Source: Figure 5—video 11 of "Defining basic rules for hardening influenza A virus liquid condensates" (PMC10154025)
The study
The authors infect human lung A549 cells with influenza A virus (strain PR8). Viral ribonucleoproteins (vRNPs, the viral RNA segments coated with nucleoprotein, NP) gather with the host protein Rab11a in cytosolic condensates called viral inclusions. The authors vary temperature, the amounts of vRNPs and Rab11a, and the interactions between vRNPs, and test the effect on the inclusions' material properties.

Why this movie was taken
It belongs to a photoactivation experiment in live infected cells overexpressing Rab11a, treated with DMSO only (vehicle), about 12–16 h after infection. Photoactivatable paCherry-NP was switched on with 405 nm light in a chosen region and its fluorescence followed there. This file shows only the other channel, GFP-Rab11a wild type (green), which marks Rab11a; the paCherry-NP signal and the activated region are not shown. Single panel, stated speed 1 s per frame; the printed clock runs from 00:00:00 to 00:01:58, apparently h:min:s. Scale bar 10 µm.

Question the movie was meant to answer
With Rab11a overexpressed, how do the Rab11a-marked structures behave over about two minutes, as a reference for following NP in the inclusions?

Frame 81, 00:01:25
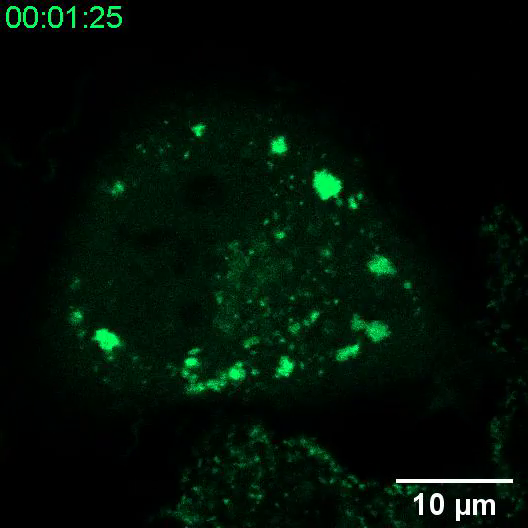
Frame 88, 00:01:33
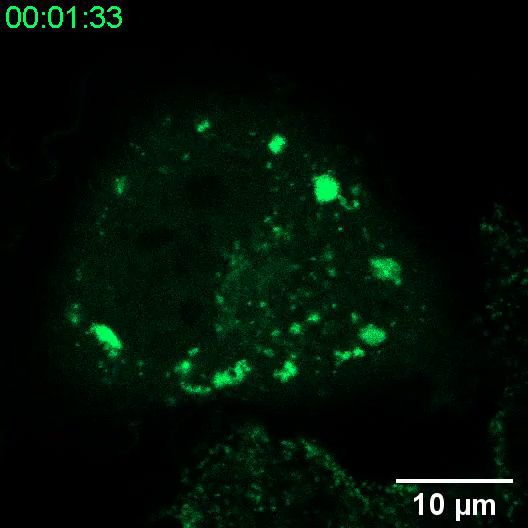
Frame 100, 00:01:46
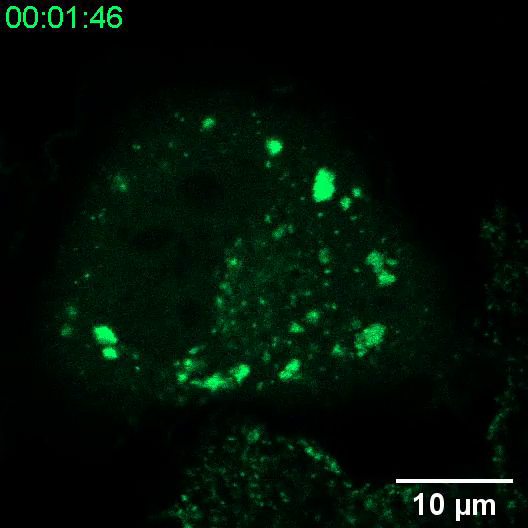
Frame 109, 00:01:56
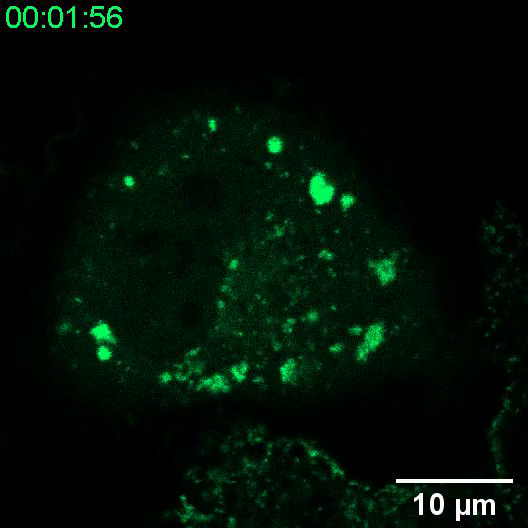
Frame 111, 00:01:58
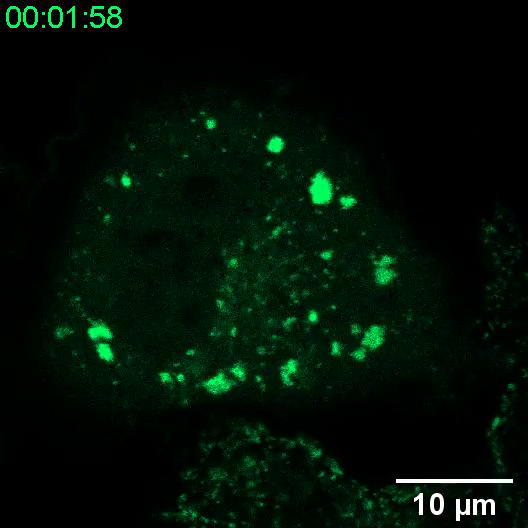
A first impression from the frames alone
Rab11a signal returns to a probably bleached inclusion by capture of a whole cluster, not by gradual exchange. Seen: the inclusion dims at 6-8 s and stays dim for about 90 s. Its neighbour splits into two puncta by 97 s, and one touches, withdraws, then joins by about 106 s. The inclusion is visibly brighter from 106-110 s as the neighbour dwindles. My earlier sums put it at about half, then about three quarters, of its displayed pre-pulse level, with the pair's total nearly constant. Inference: Rab11a moves between inclusions as membrane-bound packets, so coalescence would dominate exchange. This is one event, on a partly saturated display.

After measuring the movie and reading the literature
Bleached viral inclusion brightens as neighbour attaches
In one influenza-infected cell, one of two light-bleached viral inclusions gained Rab11a signal when a piece of a bright neighbour stuck to it, and the other, with no lasting contact seen, ended no brighter than it began.

Tests that could not be run come first: raw volumetric data, and many bleached inclusions compared with and without contact. This is 1 cell, 2 bleached inclusions and 1 lasting attachment.

The event is real. The 405 nm pulse that switched on paCherry-NP also dimmed GFP-Rab11a in exactly two inclusions. One has a bright, unactivated neighbour; the other made no lasting contact that I saw.

After the pulse the lower inclusion held about 60% of its displayed signal, creeping from 63.5 to 70.1 units by frames 71-85. The neighbour split; one part touched at frame 93 and withdrew with no gain, then attached over frames 99-102. The inclusion went from 75 (frame 97) to 91 (frames 102-111), while the neighbour fell from 39 (frame 94) to 13. Window means of the total stayed at 108-113. The upper inclusion began at 70 and ended at 66, with a transient rise to 76 at frames 86-98 for which I noted no contact. Clipping affects the pre-pulse reference, so '86% recovered' is an upper figure.

The red channel, which the first reader lacked, identifies the new material: the attached piece is rich in Rab11a and poor in activated NP, hence from the neighbour. It also narrows the claim. The piece stays a visible lobe, mixes only partly and looks partly separate in the last frame. Brief joins of the two masks, at frames 34, 93 and 96, raise the sum as much without a lasting gain, so the sum shows attachment rather than intake. The better test, GFP in the NP-rich core, rose modestly (155 to 166; control 146 to 141), but that rise had begun before stable attachment (144 at frames 71-85). So what is seen is attachment of part of a neighbour; content uptake is uncertain, and movement in membrane packets and dominance of coalescence are untested.

Fusion and fission of these inclusions are established. The source paper shows them with Rab11a overexpression and calls earlier recovery experiments too variable because inclusions are small and dynamic. The nearest paper I opened, PMC6456594, describes inclusions constantly exchanging material and variable, sometimes non-monotonic recovery of GFP-NP. Fig 5E appears to show these very inclusions in the NP channel. In what I read, Rab11a bleaching and its return by attachment are not reported, which leaves one two-colour example as new.

A small methodological note remains: NP was normalised to GFP, and an attachment lowers that ratio with little NP loss (0.84 to 0.68, against 0.87 to 0.81). Whether this touched the published curve cannot be told. Overall: a clear single example of a known process.

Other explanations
1. Gradual exchange (10% as main cause, likely minor contributor). For: L 63.5 to 70.1 before contact; core 144 to 155 before stable contact. Against: U ends at 66 from 70; step timing; N's loss.
2. Overlap or focus shift without true joining (20% as main cause). For: one plane; joined masks at 34, 93, 96 without lasting gain; total dips ~10% at 97-99; the other half of N dims at 102-105 and partly returns at 111; lobe separate-looking at 111. Against: complementary totals, steady cell mean (24-25), U not raised at 102-111.
3. Denser packing (10% as contributor). For: core GFP rises. Against: core NP falls 148 to 136.
4. Saturation: affects the pre-pulse reference and percentages, not the event.

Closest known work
Nearest: PMC6456594 (opened). Same: inclusions fuse, split, take up small material and 'constantly exchang[e] material amongst them'; FRAP very variable, with regions gaining or losing intensity. Differs: GFP-NP bleached, not GFP-Rab11a; no recovery step tied to one attachment in the passages read. Left as new: only this single two-colour example.
PMC10695400 (opened): GFP-Rab11a inclusions exchange material, fission and fusion on the ER; no bleaching of an inclusion in the passages read.
PMC10154025 (source, opened): fusion/fission and NP photoactivation.
PMC6946661, PMC8580480, PMC13645380 (not opened; search openings only): Rab11A tracking in infection; theory of condensate exchange.

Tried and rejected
Gradual recovery as main cause: U ends at its starting level. Saturation during the event: negligible. General brightening: cell mean flat. NP exchanging faster than Rab11a: not supported, because cell-wide red excess fell 313 to 198, so paCherry photobleaching is not excluded. Earlier reverse transfer: N's red sum goes 8.3 (frame 22) to 17.8 (frame 30) after an NP-bright extension of L points at N, while far inclusions stay near baseline; small, noisy, and N's red had already begun to rise by 10-19.

